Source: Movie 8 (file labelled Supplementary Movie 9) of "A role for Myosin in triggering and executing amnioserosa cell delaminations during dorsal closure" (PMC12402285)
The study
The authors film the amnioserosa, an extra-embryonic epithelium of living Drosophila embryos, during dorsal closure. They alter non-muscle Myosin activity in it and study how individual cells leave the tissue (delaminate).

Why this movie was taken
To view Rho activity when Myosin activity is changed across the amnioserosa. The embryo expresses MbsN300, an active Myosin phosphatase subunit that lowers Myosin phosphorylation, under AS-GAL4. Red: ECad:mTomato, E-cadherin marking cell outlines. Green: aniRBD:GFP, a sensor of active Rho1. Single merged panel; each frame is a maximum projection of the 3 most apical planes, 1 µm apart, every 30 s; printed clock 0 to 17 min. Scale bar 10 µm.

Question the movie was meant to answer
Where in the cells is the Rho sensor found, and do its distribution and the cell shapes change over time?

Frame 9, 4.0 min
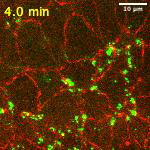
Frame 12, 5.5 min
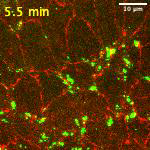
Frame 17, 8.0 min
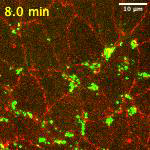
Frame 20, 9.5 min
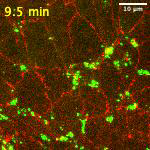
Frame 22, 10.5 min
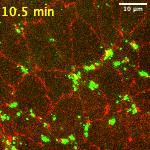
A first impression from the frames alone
The narrow cell's tip leaves its vertex, but no clear E-cadherin junction forms in the gap. In frames 1-7 the narrow cell's lower tip meets a small Rho cluster at a shared vertex. From about frame 8 the tip retracts, and by frame 12 it is roughly 3-4 µm from that cluster. If the sheet stays sealed, the second shrinking cell and the broad territory should now share a new border there, yet no continuous E-cadherin line bridges the gap through frame 24. The cluster left behind enlarges. This could be a junction with very little E-cadherin, a junction below the imaged planes, or (less likely) local loss of separation between the two cells. It also means the second cell's measured shrinkage after about 6 min rests partly on a border that is barely visible, so the notes' claim that two neighbours constrict is less secure than the narrow cell's closure.

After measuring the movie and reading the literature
Faint new border left beside a vanishing cell
In one event in one fly embryo, a narrow cell pulls away from its corner and leaves a space where its two neighbours should meet; no E-cadherin line can be established there, but the same measurements also miss most stretches of borders known to exist nearby, so the blank does not show that a junction is missing.

The tests that would settle this finding cannot be run here: the unprojected stack (ten planes acquired, three projected), a membrane marker, or a cytoplasmic tracer. What follows rests on one event in one MbsN300 embryo.

When a narrow cell leaves an epithelium by zipping along its length, its two long-side neighbours should meet behind the retreating tip. The retreat is real. The tip's lower edge lies about 1 um from the Rho cluster in frames 1-6, 3.5 um at frame 12 and 5.7 um at frame 24, while the cluster hardly moves and grows from 9 to 67 bright pixels. Drift and repeated frames do not explain it.

Whether a junction forms in the gap is undecided. In frames 11-15 a faint spur is visible; its contrast is at the 88th-93rd percentile of cell interiors in frames 12-15, but 0 of 4 frames pass the 95th, and green spots lie close by. In frames 16-24, 0 of 9 pass. Yet in those frames the same test misses 42 of 54 segments of borders known to exist: 26 of 27 on the second cell's lower border, 8 of 18 on its upper border and 8 of 9 on a neighbouring arc. A blank result from this test cannot establish absence.

Some measurements favour a true gap. The lower border is stronger than the gap in 9 of 9 late frames, though over shorter paths, and gap contrast ends at -0.9 in frames 23-28. A second test ranks the lower border fainter than the gap in frames 16-22. Brightness differs between the two cells, red 76-84 against 59-66 in frames 17-27, but the step was reversed at frame 9 and nearly vanishes beside the gap in frames 16-18, so it only weakly disfavours fusion.

I favour a border below detection (about 65%) over a true local gap (about 27%). Cause and mechanism are untested. The first reader's caution about area measurements after about 6 min is reasonable, as that border and the lower one are hard to trace; I did not measure areas.

The source paper describes elongated cells leaving a new junction and reduced E-cadherin beside some late delaminating cells. I viewed Figures 1-3; the supplementary images could not be seen. None of 5 other movies shows a clear matching gap; control Movie 1B keeps a continuous junction. Stable junctional gaps in MbsN300 amnioserosa are already in print (PMC6291457). What remains new is at most the timing of a possible gap in one event.

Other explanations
1. A real local adherens junction gap with cells still apposed: about 27%. For: the contrary measurements above; stable junctional gaps are published in MbsN300 amnioserosa. Against: faint trace in frames 12-15; low power of the test.
2. Display or focus effect alone (red haze in the second cell rises from 64 to 80-84; colour compression beside saturated green): not exclusive, and probably contributes to either of the above. Focus was not measured independently.
3. Cell fusion or loss of separation: about 3%. Against: red 76-84 in the second cell and 59-66 beyond, frames 17-27. That step is weak evidence: it was absent or reversed at frame 9 (60 against 63), grew with the haze, and right beside the gap nearly vanishes in frames 16-18 (78 against 76). Not excluded without a cytoplasmic or membrane marker.
4. Tip and vertex never joined: about 5%. Against: red 106-130 between them in the 5 of frames 1-6 with a measurable row.

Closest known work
PMC6291457 (opened at keyword passages), the nearest: same tissue and same MbsN300 perturbation, with stable junctional gaps and junction disruption reported (its Fig. S4E, not viewed). Differs: described in relation to junction overstretching; the passage read does not mention a delaminating cell's retreating tip or Rho. Left as new: only the timing of a possible gap beside one retreating tip with a growing Rho cluster, and the gap itself is not established.
PMC12402285 (source, opened): new-junction delamination and lower E-cadherin beside late delaminating cells; does not follow E-cadherin on the nascent border in the passages read.
PMC2657781 (opened at keyword passages): Arm and E-cadherin fall in apoptotic fly embryonic cells; concerns the dying cell.
PMC3208594 (opened at keyword passages): E-cadherin states in dorsal closure; no such gap in the passages read.

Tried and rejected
First best-path test: its null windows touched borders; stricter windows still have a broad upper tail (maximum 35-77), which lowers power. Automatic tip finding slid along the narrow cell in several frames, which also affects test 2; distances were therefore taken from the lower half-height edge. My earlier wording that the second cell's lower border fades 'by the same amount' as the gap is withdrawn: the gap has no earlier baseline, and tests 1 and 2 disagree on which is fainter. Movie 6 tried as a deep-projection check, too coarse. Cell areas were not measured. Literature searches gave no closer case than PMC6291457.

